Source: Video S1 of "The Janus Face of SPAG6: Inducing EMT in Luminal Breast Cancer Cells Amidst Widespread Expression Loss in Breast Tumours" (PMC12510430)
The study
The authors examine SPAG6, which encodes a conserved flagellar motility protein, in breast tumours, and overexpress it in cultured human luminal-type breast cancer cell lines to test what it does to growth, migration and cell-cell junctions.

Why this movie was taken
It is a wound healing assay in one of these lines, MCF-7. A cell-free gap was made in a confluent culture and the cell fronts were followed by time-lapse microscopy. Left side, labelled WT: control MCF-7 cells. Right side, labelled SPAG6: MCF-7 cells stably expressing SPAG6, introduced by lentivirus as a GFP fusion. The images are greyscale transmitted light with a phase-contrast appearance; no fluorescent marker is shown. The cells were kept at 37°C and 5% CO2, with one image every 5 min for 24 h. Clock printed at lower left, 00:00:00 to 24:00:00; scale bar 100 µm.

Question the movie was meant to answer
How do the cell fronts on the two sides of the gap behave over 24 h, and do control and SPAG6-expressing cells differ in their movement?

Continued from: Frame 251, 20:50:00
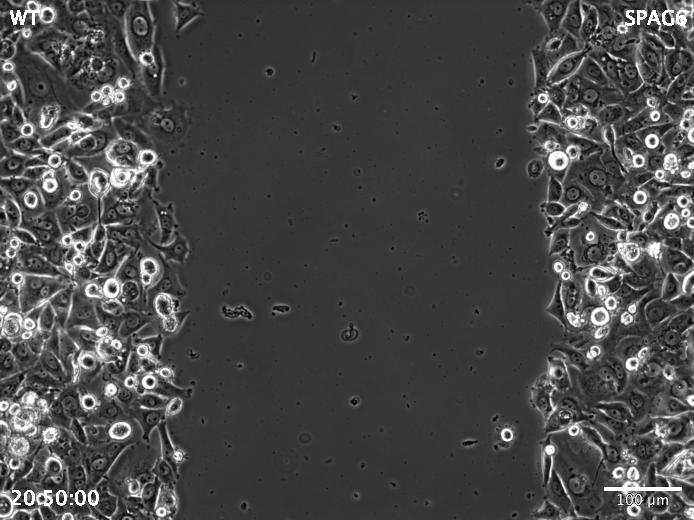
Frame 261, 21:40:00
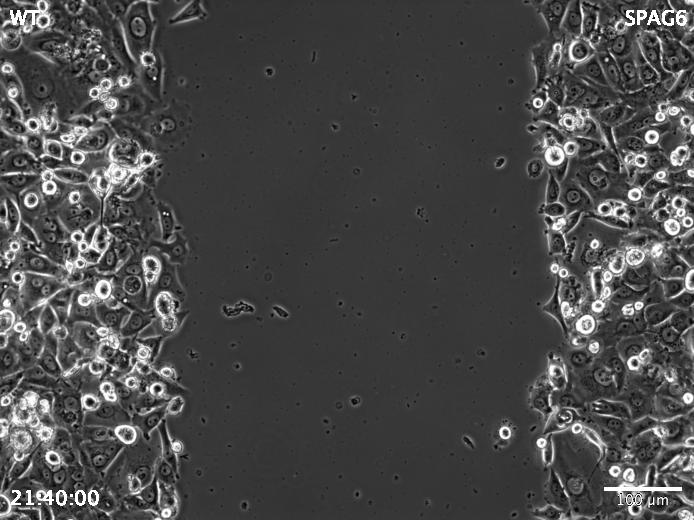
Rounding and contraction again outpace migration, this time mostly in the SPAG6 sheet. Near its upper margin, a long, flat spindle cell becomes a round, bright-rimmed body about 30 µm across within one five-minute interval, between 21:05 and 21:10. By 21:40 it is already flattening again, with a single nucleus and nucleolus in view. Sudden loss of grip and recovery fit better than mitosis. In HeLa cells a partial loss of adhesion is enough to trigger cortical contraction and rounding of interphase cells (PMC10165398). Farther down, spindle-shaped cells behind the margin draw up into a refractile, lobed group by 21:40. This could be blebbing, division or neighbours contracting together. The angular body beside the granular clump becomes a granular sphere, which supports degeneration over swept-together debris.

The triangular SPAG6 border cell sharpens into a concave, pointed shape, probably pulled between anchored corners. The uppermost control cell extends its tip about 5 µm, while a dark process lower down retracts, so local gains and losses roughly cancel. The isolated cell keeps its core and skirt. A loose body drifts about 200 µm to the SPAG6 margin by 21:15, again consistent with flow. Roughly 450 µm remains open.

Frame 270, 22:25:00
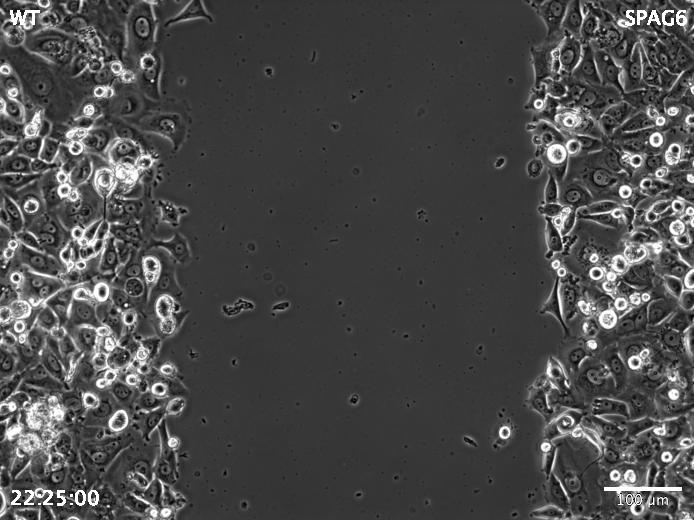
Cells in both sheets release and regain their grip, but still without real advance. In the control, a border cell long stretched along the margin draws in its lower end and becomes a compact, spiky star, mostly between 22:20 and 22:25. Rear release followed by contraction probably explains this, with the spikes being retraction fibres or remaining anchors. Above it, a broad lamella gives way to a pointed cell with a concave edge, another turn of the protrusion cycle, while the uppermost cell extends its tip about 5-10 µm. Behind the front, a narrow dark cell rounds into a bright ring by 22:20, entering mitosis or losing adhesion.

In the SPAG6 sheet, the cell that rounded near 21:10 has flattened by 22:25. It respreads gradually around one nucleus with a nucleolus, and no second daughter appears, so it went through a reversible loss of adhesion rather than a division. The refractile, lobed group again looks spindle-shaped, favouring reversible contraction over apoptosis. The isolated cell remains unspread, and roughly 450 µm stays open.

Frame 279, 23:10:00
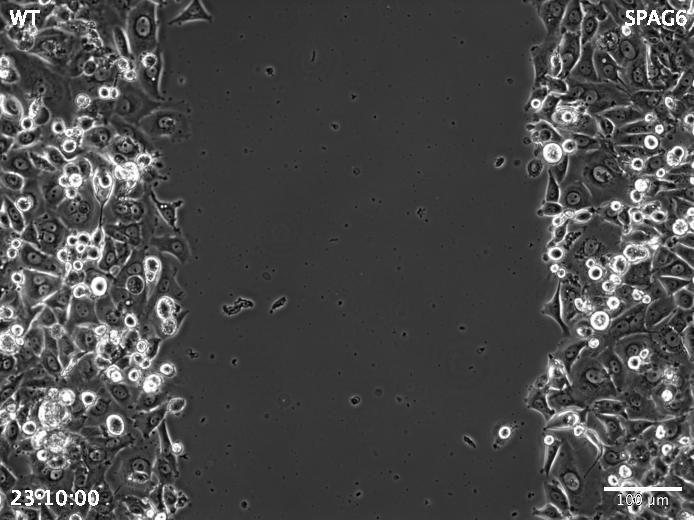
The margin is again changing grip without gaining ground. The control cell that had contracted into a spiky star reverses: by 22:50 it has re-extended along the edge and stays angular, supporting lost and regained adhesion over detachment or mitosis. Above it, a pointed border cell respreads into a broad lamella, another turn of its cycle.

Behind the control front, a dark granular sphere collapses between 22:30 and 22:50, leaving irregular fragments, probably lysis of a dying cell or vacuole. Near the margin, a ring-shaped cell appears doubled by about 22:40 to 22:50, then granular and lobed by 23:10; blebbing or loose cells meeting seem likelier than division. A cluster of spindles gives way abruptly to several round bodies around 23:00, perhaps contraction together or loose cells shifting.

In the SPAG6 sheet, a narrow border cell beside the lobed group rounds into a ring, so adhesion is weak there too. The isolated cell is unchanged, and roughly 450 µm remains open.

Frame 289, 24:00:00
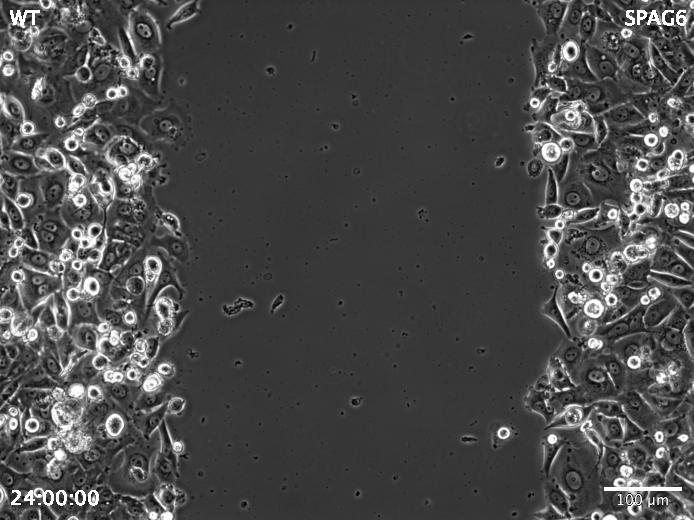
At the control margin, the border cell that had re-extended lets go again: it shifts between triangular and star shapes until 23:50, then draws in to a compact oval by 24:00. Repeated adhesion loss and cortical contraction best explain this cycling. The uppermost control cell narrows from an angular shape to a spindle pointing into the gap by about 23:45, giving it a clearer axis but little travel, while the broad lamella below it persists.

The upper SPAG6 cell that had rounded and respread around a single nucleus rounds again, between 23:35 and 23:40. A second round in about two and a half hours points to unstable adhesion rather than mitosis. Lower on that border, a narrow cell draws up by 23:35 against the one already round, so grip is failing there too. The isolated cell remains unspread.

After 24 h roughly 445-455 µm is still open. The control border has gained about 40 µm, most of it in the first 16 h, and the SPAG6 border about 20-25 µm. Both protrude far more than they advance. Two SPAG6 cells broke away but neither led the sheet, and with an SPAG6 border that was ragged from the start and only one field, slower advance cannot be pinned on SPAG6.

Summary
MCF-7 cells, coupled into sheets by junctions, can close a gap only if border cells turn protrusion into grip and pull their neighbours forward. Here they did so slowly and only for a while. Control border cells flattened, probably shared tension along a smooth margin in the first hours, then extended ruffled lamellae from about 02:20 while staying joined. One control leader caught a particle in the gap near 05:15 and drew it back over itself by 08:55. The SPAG6 border, ragged from the start, lost two cells by 04:30. One crawled on a broad fan about 60 µm in an hour, then stalled and left the field. The other crawled until about 06:25, stalled by 09:10 and collapsed into a ball at 14:00. The control margin gained about 36 µm by 15:45 but only a few micrometres more. The SPAG6 margin gained about 14 µm by 10:20 and little after. Later, abrupt rounding, respreading and probable death outpaced migration in both sheets. By 24:00 the margins had gained about 40 µm (control) and 20-25 µm (SPAG6), leaving about 445-455 µm open.

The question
Partly. Both fronts leave most of the gap open, and the control margin advances nearly twice as far, the lead building between about 06:00 and 16:00. That is compatible with SPAG6 slowing the sheet, but each border varies by tens of micrometres along its length and the SPAG6 edge began ragged, so one field cannot settle it. It also runs against other systems: in the companion T47D movie the SPAG6 front advances about 300 µm against 70 µm for its control, and mouse fibroblasts lacking Spag6 are less motile (PMC4653743). Two escapes on the SPAG6 side and none clearly seen on the control side hint at looser cohesion but do not establish it. Junctions, GFP and proliferation are not shown.

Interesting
1. Round, refractile cells and bodies roughly double in both sheets, rising from about 11:00 onward, and the control front stalls in the later part of that rise. Crowding, death, loosened adhesion or imaging stress could contribute. I am confident of the increase but not the cause. Cleaved caspase-3, phospho-histone H3 and a viability dye would separate them, with imaged and unimaged cultures compared.

2. Some flat cells become balls within one five-minute interval (SPAG6, 05:25-05:30, 13:55-14:00, 21:05-21:10), and one of them respreads around a single nucleus and rounds again at 23:35-23:40. A control oval with two nuclei also rises and settles (17:05-18:00). This looks like sudden adhesion failure with cortical contraction rather than mitosis; I am moderately sure. Labelled paxillin, myosin and chromatin would test it, and a ROCK inhibitor should block the collapse.

3. The escaped SPAG6 spindle cell loses polarity, then stays rounded or poorly spread for ten hours without daughters. Isolation may remove polarity or survival cues. Low confidence from one cell. Laser-isolating control and SPAG6 cells carrying chromatin and caspase reporters would test this.

